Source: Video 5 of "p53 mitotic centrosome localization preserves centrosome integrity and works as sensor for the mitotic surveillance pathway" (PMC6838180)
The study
The authors interfere with p53, or with its localization to centrosomes during mitosis, in nontransformed human cells, human tumor cells and mouse cells. They then examine centrosomes, mitosis and cell fate, partly by live imaging.

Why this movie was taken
It is the control for the tumor-cell time-lapses. U2OS human tumor cells were transfected with a universal negative-control siRNA (CTRi), for comparison with p53-depleted U2OS cells and U2OS cells expressing a peptide that blocks p53 centrosome localization. Single panel, transmitted light, no fluorescent marker: grey relief shows cell shape and surface only, so centrosomes and p53 are not labelled. The methods say DIC with a 40X objective; the video legend says phase-contrast. Cells were kept at 37 °C and 5% CO2. Images were taken every 6 min and shown at one per 250 ms, so many file frames are repeats. The printed clock runs from 0 to 216 min. Scale bar 10 µm.

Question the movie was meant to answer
How do control U2OS cells behave over the recording, and if a cell enters mitosis, what are its timing and fate?

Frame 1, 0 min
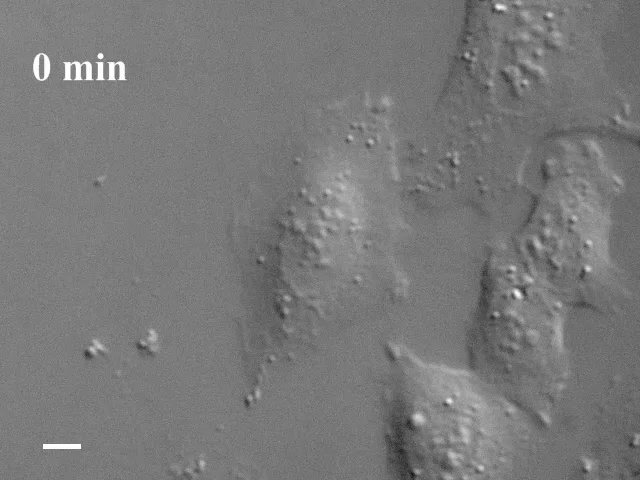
These are U2OS osteosarcoma cells, which adhere to their substrate through integrin-based adhesions and spread by pushing out actin-rich lamellae. They retain wild-type p53, so a control siRNA should leave p53 and its mitotic centrosome pool intact. In a normal division, a cell loosens its adhesions and rounds up as its cortex stiffens, its two centrosomes organize a bipolar spindle, and the checkpoint holds anaphase until the kinetochores are attached. The cell then cleaves and the daughters respread. In U2OS, rounding to cleavage usually takes roughly an hour or less, so 6 min sampling should resolve it. The comparison asks whether losing p53, or only its centrosomal pool, changes that timing or the daughters' fate. Centrosomes and p53 are unlabelled here, so shape has to report the outcome.

At the start every cell in view looks to be in interphase: none is rounded, and no furrow is visible. The central cell is very flat, with a thin lamella around a thicker, granule-rich middle, and the granules are probably vesicles, lysosomes or lipid droplets. Two neighbours abut each other, and the cell below them is thicker, with a pointed, anchored corner. Relief alone cannot separate G1 from G2, so which cell will divide, if any, is still open.

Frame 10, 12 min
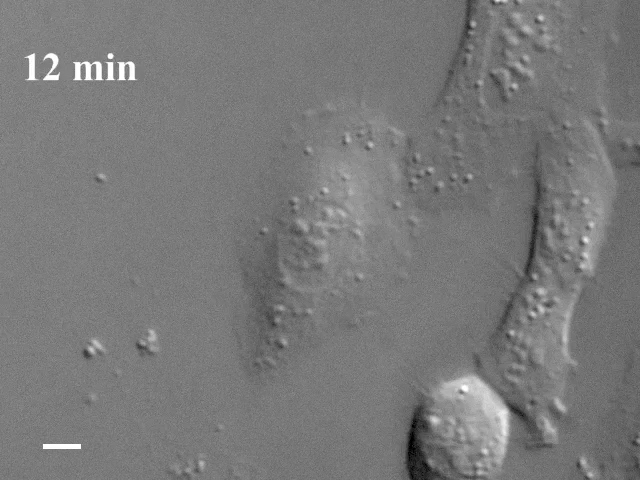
The thick lower cell is rounding up, most likely on entry into mitosis. By 6 min it has lost its pointed, anchored corner and its margin has drawn in, leaving fine strands that are probably retraction fibres. By 12 min it is a compact, steep-sided body with a smooth edge. In other cultured cells, Cdk1 activation dismantles focal adhesions while RhoA-driven actomyosin tension and osmotic pressure round the cell, making room for the spindle (PMC7423972), and this probably happens here too. A dying or detaching cell can also round, but this one shows no blebbing or fragmentation. Chromosomes and spindle cannot be made out, so a later furrow would be the proof. My earlier interphase reading was too broad: this cell may already have been in late G2 or prophase at 0 min.

The two abutting neighbours stay spread but pull in side protrusions and become a narrower, straighter pair, which looks like ordinary interphase motility. The central cell remains flat, but its pointed lower end draws back by about 8 µm and its upper end shortens too, so it is already giving up adhesions at both ends.

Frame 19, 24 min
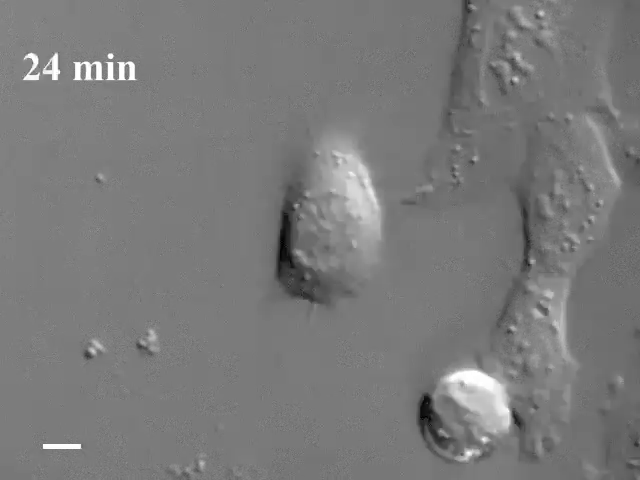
The central cell is now rounding up too, probably entering mitosis soon after its neighbour. It is still flat at 18 min, although its ends have gone on drawing in and its length has fallen by about a sixth since 0 min. By 24 min it has pulled in its broad lamella and become a thick, steep-sided oval with a fine strand at its lower edge, probably a retraction fibre. The slow withdrawal of its ends followed by collapse within one 6 min interval fits gradual adhesion loss that then gives way under actomyosin tension. Its flatness at 0 min therefore did not rule out late G2. Stress-induced retraction could look similar, and only a later furrow would settle it.

The lower cell is nearly spherical by 18 min and stays so, without a furrow, at 24 min. That fits prometaphase or metaphase, when kinetochores attach and the checkpoint restrains anaphase, although the spindle cannot be seen. About 18 min after rounding began, it is not unusually delayed.

The abutting neighbours remain spread, and the upper one broadens again. The large cell above them draws its lamella into a pointed process, probably interphase edge remodelling.

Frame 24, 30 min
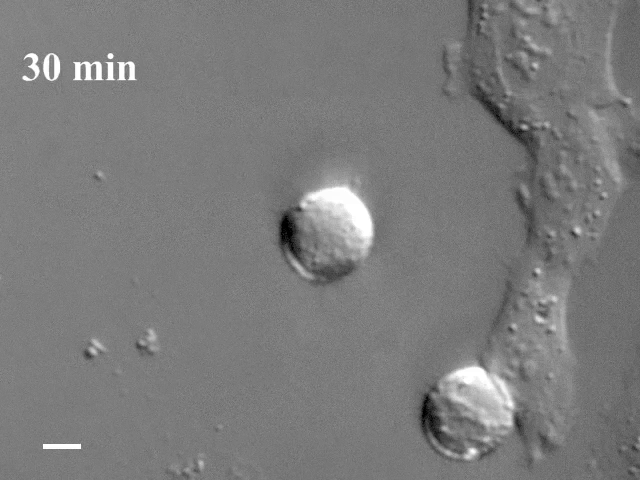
The central cell has completed rounding, which strengthens the case that it is in mitosis. The thick oval of 24 min is now a smooth sphere about 24 µm across, matching its rounded neighbour, so the change from spread to spherical took about 12 min. A contractile cortex working against raised internal pressure would probably produce this shape. Its surface shows no blebbing, which argues against apoptosis, but stage and spindle remain hidden.

The lower cell stays round and unfurrowed about 24 min after rounding began, so it has not visibly begun cytokinesis. Its interior shows an oblique ridge, but relief alone cannot identify this as a metaphase plate. Continued kinetochore attachment or chromosome alignment is the likely reason for the hold, still within a normal duration.

The large upper cell has withdrawn its pointed process within one interval, leaving a straight, steep margin. Such quick recoil suggests that its tip adhesions released under actomyosin tension, while the cell itself remains spread, as in interphase migration.

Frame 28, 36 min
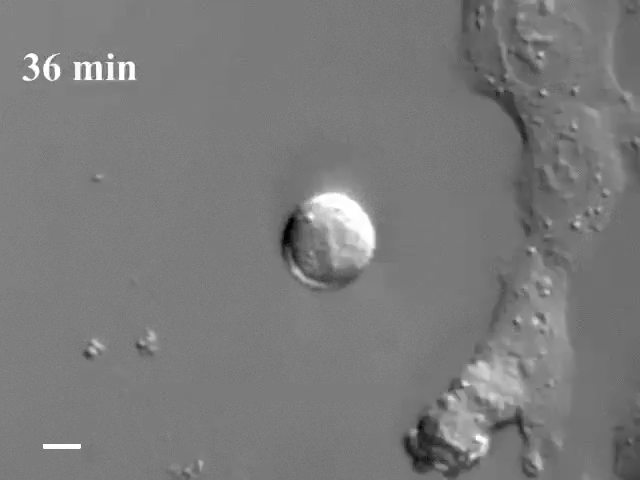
The lower cell has left its round hold and is most likely in anaphase or early cytokinesis, roughly 30–36 min after it began to round. Within one interval it has lengthened into two knobbly lobes with a shallow waist, lying partly against its spread neighbour. Its long axis runs across the oblique ridge seen at 30 min, so that ridge was probably the metaphase plate after all.

In other dividing cells, APC/C releases sister chromatids once the checkpoint is satisfied. The spindle then directs RhoA and myosin II to the equator, and blebs at the poles relieve cortical pressure. That would explain the blebs here. Apoptosis also blebs, but this elongation and two-lobed shape favour division; separated, respreading daughters would settle it.

The central cell stays round and smooth, now with a ridge across its middle. This could be chromosomes aligning, though image compression makes such detail uncertain. The spread neighbours show only modest edge remodelling.

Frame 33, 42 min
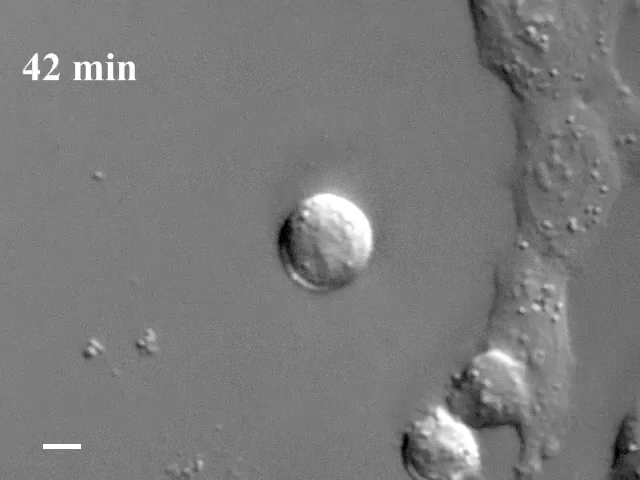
The lower cell has cleaved into two daughters, which confirms that its rounding was mitosis. In one interval its shallow waist became a deep cleft between two rounded bodies of similar size, each about 20 µm across. That is close to what an equal split of a 24 µm sphere would give, and apoptotic fragmentation would hardly produce it. Rounding to cleavage took about 36–42 min, a normal time for U2OS. An actomyosin ring probably closed the furrow onto the central spindle. The daughters are also smoother, with few blebs left near the cleft, as expected when cortical tension evens out after furrowing. They still touch, so a midbody bridge may persist; abscission usually comes much later, and chromosome segregation cannot be judged.

The central cell remains round without a furrow, about 18–24 min after it began rounding. Its midline ridge has become less distinct, which could reflect chromosome or spindle movement or a focus change, so anaphase cannot be inferred. The neighbours stay spread.

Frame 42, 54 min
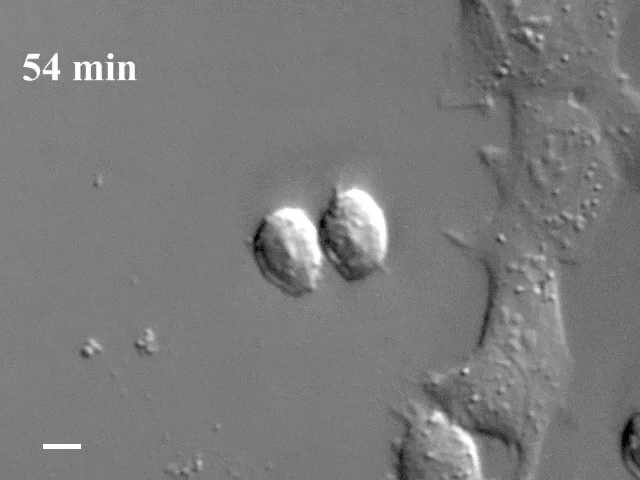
The central cell has divided, which confirms that its rounding was mitosis too. It is still a smooth sphere at 48 min, but by 54 min there are two similar-sized daughters, so any anaphase elongation and furrowing fell within one 6 min interval. It is first seen cleaved 30–36 min after rounding began, slightly sooner than its neighbour. Both control cells thus divided in two without visible delay, consistent with a working spindle and checkpoint. The daughters are ovals lengthened along the cleft, with small edge projections that could be retraction fibres or early adhesions.

The first pair is already leaving mitosis. By 48 min the upper daughter has flattened against the spread neighbour and sent out a pointed protrusion, while its sister remains thicker but gains a fringe by 54 min. Falling Cdk1 activity probably lets adhesions and Rac-driven actin protrusion return. The flattened daughter's border with its neighbour is hard to trace, though nothing here shows fusion. The interphase cells extend new thin protrusions.

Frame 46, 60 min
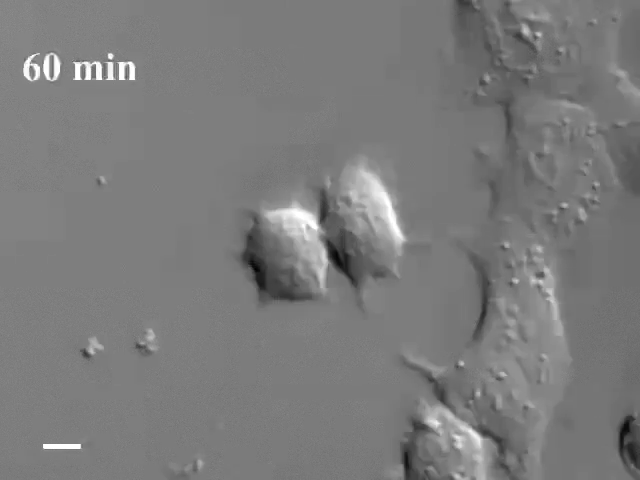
The central cell's daughters are already respreading, within 12 min of the last time their mother was seen as a sphere. Both cover more substrate and look less steep-sided. One has become polygonal with small pointed corners, while its sister has lengthened along the cleft and put out tapered processes away from it. Concave edges between pointed corners suggest that new adhesions are anchoring the cortex while actomyosin pulls between them, perhaps partly at retraction fibres left by the mother. That both daughters do this together fits a shared mitotic exit. They still touch, but a midbody bridge cannot be resolved.

In the first pair, the flattened daughter, or the neighbour it lies against, has extended a slender process into open space and filled most of the gap beside the thicker sister. That sister now looks lower and more granular, so it is probably flattening too. Some thin protrusions on the interphase cells have faded, but compression smooths this frame, so their retraction is uncertain.

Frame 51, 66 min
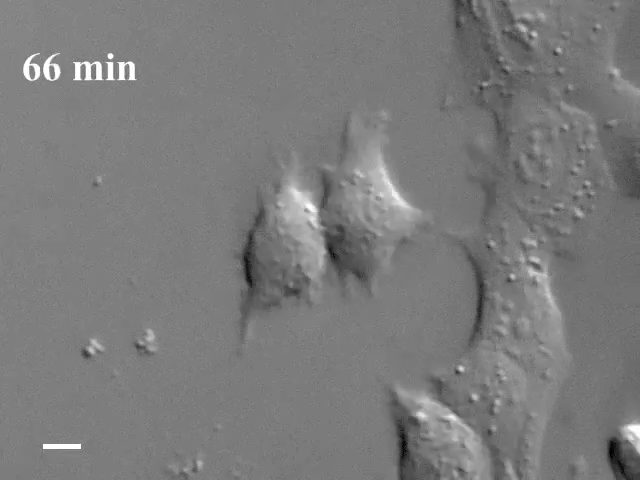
The central cell's daughters are now switching from rounded to adherent, polarized shapes, 12 min after they were first seen separated. The daughter nearer the spread neighbours pushes a lamella about 13 µm beyond its former end and draws a corner out toward the neighbour, leaving concave edges. Its sister tapers at one end and extends a thin tail at the other. Arp2/3-driven actin growth with new integrin adhesions would probably produce this, while actomyosin tension pulls the margins in between. The drawn-out corner follows a faint strand already present at 60 min, which fits guidance by a retraction fibre, though it could be the neighbour's thin edge. Both bodies are lower and more granular, and they still touch; a midbody remains unresolved.

In the first pair, the slender process has disappeared, probably withdrawn as an unstable protrusion, while the thicker sister extends a pointed corner and is still less spread than the other daughter. A steep-sided cell at the field edge shows more of its body, but too little to stage.

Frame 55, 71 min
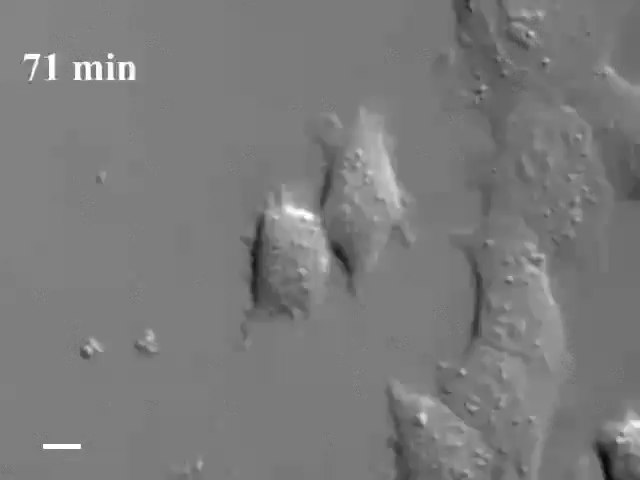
The second pair's daughters are still reshaping as they leave mitosis, and their early protrusions are not all stable. The daughter nearer the spread neighbours has lost the drawn-out corner, leaving a short side spike and a straighter flank, while the neighbour keeps a small point of its own. The corner's adhesions probably failed under actomyosin tension, so any retraction-fibre guidance there was brief. The same daughter keeps its forward extension, adds a small lobe beside it and narrows into a spindle shape, as if selecting a leading end.

Its sister pulls its tapered end back about 5 µm and becomes blockier, with its tail still faintly present. Contact between them has shrunk to a short stretch, so they may be starting to move apart; a midbody bridge still cannot be seen.

In the first pair, the thicker sister looks lower and broader, consistent with continued spreading, although compression softens its relief. The steep-sided edge cell moves further into view, but its stage remains unclear.

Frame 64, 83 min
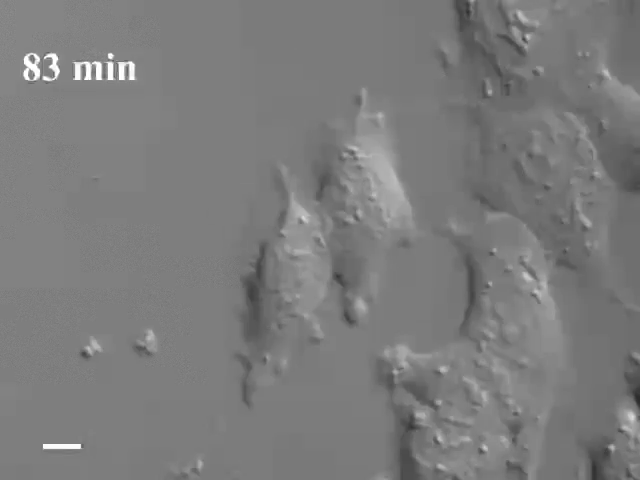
The second pair's daughters are flattening and elongating as they re-establish interphase adhesion, about half an hour after cleavage. The outer daughter changes most: its steep, blocky body lowers by 78 min as it advances along its tail, and by 83 min it is a spindle about 60 µm long, up from roughly 40 µm, with a thin process at its other end. Falling cortical tension and renewed actin-driven protrusion on integrin adhesions probably drive this. Its sister loses its small side lobe and extends a blunt, knobbed end alongside it, perhaps a ruffle or bleb. The two still lie flank to flank, so my suggestion that they were moving apart is not supported.

In the first pair, the thicker sister loses its pointed corner within one interval, while the flattened daughter pushes a lobe about 15 µm across that place. Their border is then obscured, probably by overlap and compression, so fusion cannot be inferred. The edge cell also looks lower and more granular, consistent with spreading, but its stage remains unknown.

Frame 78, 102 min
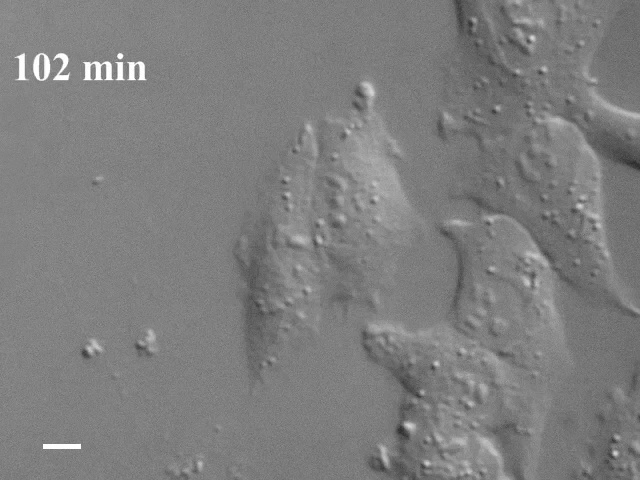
The second pair's daughters are spreading into flat, interphase-like cells about 50 min after their division, as cortical tension falls and adhesions probably mature. The inner daughter replaces its narrow, knobbed end with a thin lamella roughly twice as wide, mostly by 96 min, as expected of Arp2/3-driven spreading. A knob at its side corner at 90 min is gone by 96, and another caps its upper tip at 102, so these are probably transient blebs or ruffles. The outer daughter broadens its thin upper process and advances about 12 µm along its sister's flank. A short ridge lies inside the outer daughter, about 4 µm from the sisters' border, so it is more likely a nucleolus or surface fold than a midbody, and abscission remains unresolved.

In the first pair, the flattened daughter's lobe advances about 7 µm while the margin below draws in, suggesting a leading edge with contraction behind it. Borders with its neighbour and sister are now traceable, arguing against fusion. Both divisions have so far yielded surviving, readhering daughters. The edge cell flattens too, and no cell is newly rounding.

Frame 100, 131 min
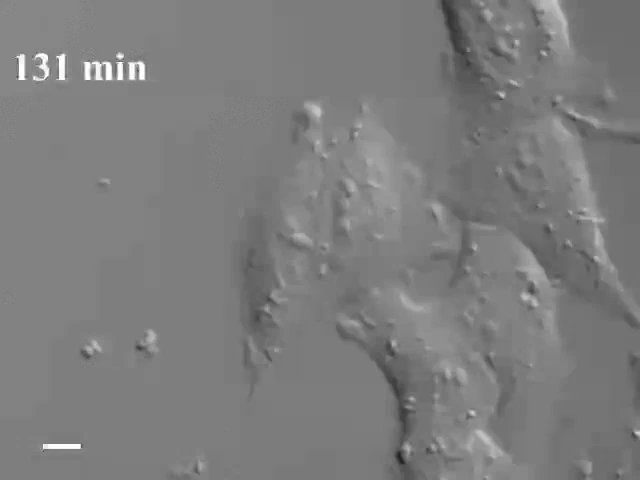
The second pair's daughters, nearly 80 min after cleavage, have moved from respreading to making contact with other cells. The inner daughter pushes a thin lamella, fastest after 120 min, toward the spread neighbour's pointed corner. Meanwhile the first pair's flattened daughter advances its lobe about 8 µm toward it, and together they nearly close the gap between the two families. Compression hides whether they touch or overlap. Arp2/3-driven protrusion probably drives both advances, while actomyosin contraction could explain the flattened daughter's now smooth, concave trailing flank.

The inner daughter's tip knob shrinks to a thin spike by 113 min, as expected of a transient bleb or ruffle, while the outer daughter's upper tip carries a knob from 107 min onward. The short ridge inside the outer daughter persists and gains an oval partner. Both stay clear of the sisters' border, and a row of similar bodies shows in the inner daughter, so these are probably nucleoli in re-formed nuclei rather than a midbody.

The large upper cell loses a blunt, granular knob at the lower end of its free flank in the last interval, pulling that corner in by about 5–6 µm, while the flank above stays in place. This is probably a withdrawn ruffle rather than rounding. Both daughter pairs otherwise survive without visible blebbing death.

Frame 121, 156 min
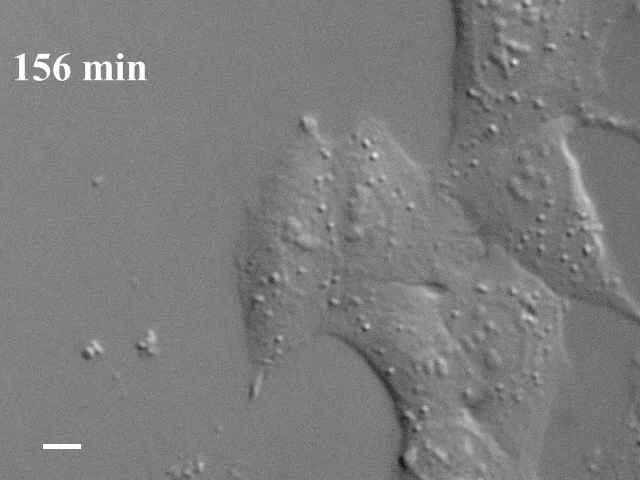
The two daughter families have joined into one low sheet, mainly between 131 and 144 min. The inner daughter's lamella meets the spread neighbour, the cleft beside its pointed corner closes, and the corner disappears into a shared margin. Arp2/3-driven protrusion probably brought them together, and cadherin contacts may then hold them, as in other mesenchymal cells, though overlap remains possible. Between the inner daughter and the first pair's flattened daughter, the remaining gap shrinks to a slit with a traceable border, arguing against fusion.

The flattened daughter's knobbed end, probably a ruffle or bleb, is gone by 144 min as that end reaches the outer daughter. The free edge below forms a smooth arch, suggesting actomyosin tension between anchored ends.

The large upper cell keeps its free flank in place, and its granule-rich lower end spreads along the upper abutting neighbour, so the loss of its knob did not lead into mitotic rounding. All four daughters appear to survive about 100 min or more after cleavage, but abscission remains unresolved.

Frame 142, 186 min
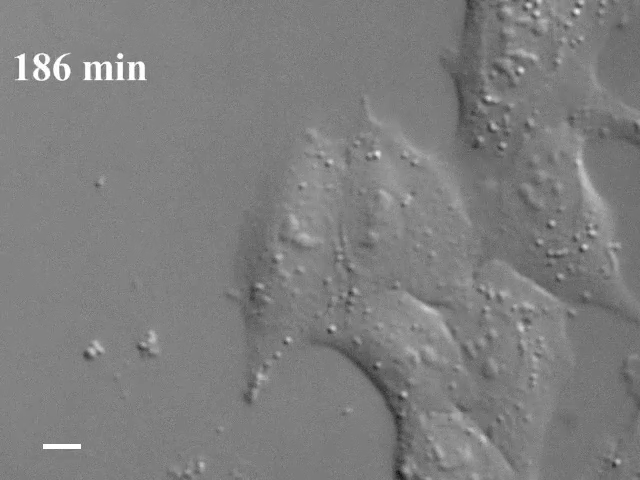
The second pair's daughters are consolidating as spread interphase cells, more than two hours after cleavage. The inner daughter advances its margin about 5–7 µm against the upper abutting neighbour, which probably reflects continued actin-driven spreading. Since their borders stay traceable, this looks like contact or overlap rather than fusion. The slit beside the first pair's flattened daughter narrows at 168 min and has closed by 174 min, leaving that daughter's steep edge as a curved ridge, so one cell may be lapping over the other.

The outer daughter draws in its lower margin around a persistent tail. Granules now extend into that tail, whose tip stays put, suggesting that actomyosin pulls against a firm adhesion. A knob on its flank at 168 min is largely gone by 174, consistent with a transient bleb or ruffle.

The large upper cell pulls granules away from its contact zone, mostly between 168 and 174 min, and its flank then draws in by about 3 µm. This is probably local retraction; no cell is newly rounding. The sisters' seam is clearer, but abscission remains unproven.

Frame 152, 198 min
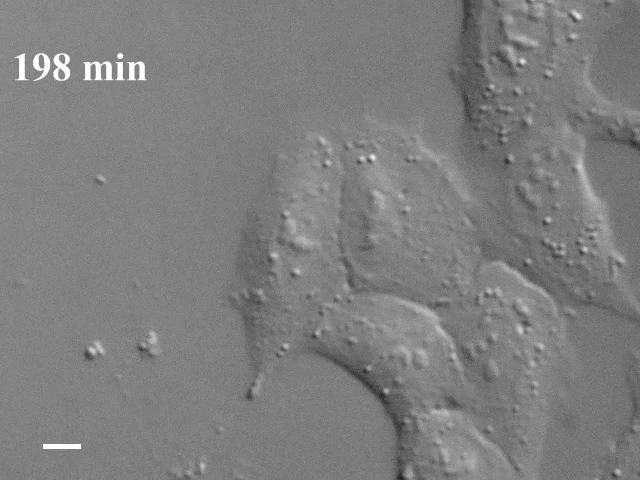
The second pair's daughters are settling into a stable contact nearly two and a half hours after cleavage, each now a spread cell with its own margin. At 186 min fine parallel folds and granules filled their border. By 192 min its lower end has sharpened into a dark groove, and by 198 min one continuous seam runs between them, meeting the flattened daughter's raised edge. Cortical tension on both sides, perhaps with cadherin adhesion, could straighten such a border. The seam argues against fusion, but it cannot show whether a midbody bridge has been cut.

The inner daughter's thin upper spike fades by 192 min and is largely gone by 198, as a broader, fringed lamella advances around it, probably by Arp2/3-driven growth. The outer daughter's tail thins and most granules leave it while its tip stays put, so cytoplasm probably drains from a still-anchored process.

All four daughters remain spread without apoptotic blebbing, and no other visible cell is rounding. The edge cell extends further into view.

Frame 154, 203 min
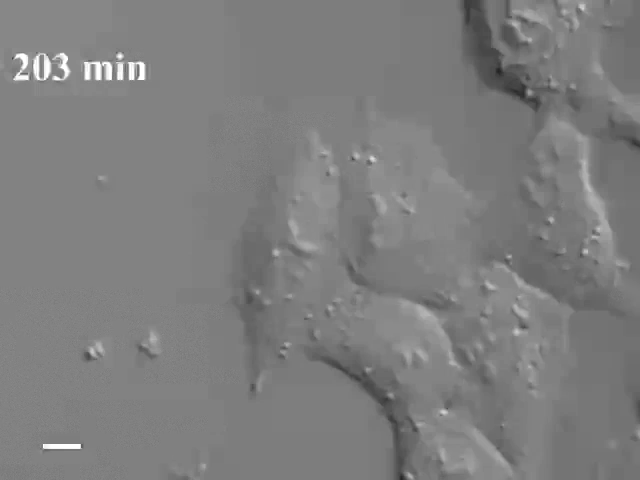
The large upper cell abruptly retracts from its contact with the upper abutting neighbour, probably because adhesions there gave way under actomyosin tension. Within one interval its granule-rich lower end withdraws by roughly 12 µm. Its free flank turns from a low, granular sheet into a steep, slanting margin, and the broad contact narrows to a short neck. The earlier clearing of granules from this zone may therefore have been the start of this retraction. The neighbour's upper end now fans out from that neck, while its low flank still appears to reach the inner daughter.

Early mitotic rounding is a second possibility for the large cell, since the central cell also collapsed within one interval. But this cell recoiled just as fast from a pointed process at 30 min and stayed spread, and most of it lies outside the field, so this stays open.

The four daughters remain spread without blebbing, and the inner daughter has put out its thin upper spike again.

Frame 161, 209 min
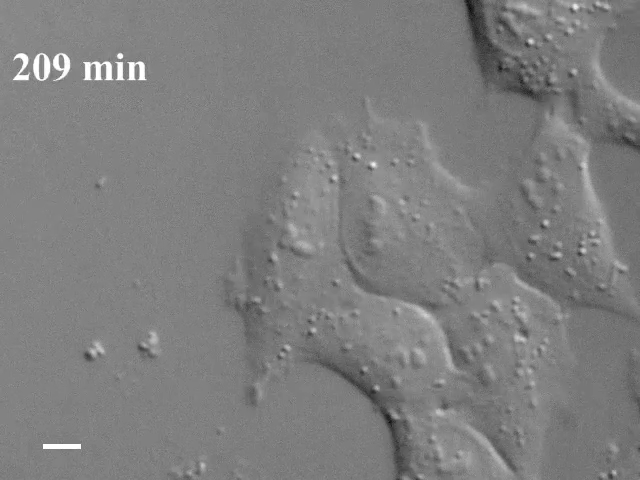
The large upper cell pauses in its retraction and keeps its narrow connection to the upper abutting neighbour. This favours local adhesion loss under tension over mitotic rounding, without excluding rounding. Its lower corner squares off slightly and granules crowd there, but it does not become a sphere. The neighbour's upper end tapers toward the neck, as expected when actomyosin pulls around a remaining anchor, and its low flank still reaches toward the inner daughter.

The inner daughter's fringed upper edge sharpens into a corner with a concave flank beside it, suggesting contraction between adhesions there, while the persisting spike shows that thin protrusion continues nearby. The outer daughter puts out small projections on its free side, and its tail tip becomes blunter but stays put.

Paired oval bodies in the first pair's flattened daughter are probably nucleoli, which would fit a re-formed interphase nucleus. All four daughters remain spread, without blebbing. The seam around the inner daughter persists, but no border can be followed between the outer daughter and the flattened daughter, so overlap, close apposition or fusion there cannot be told apart.

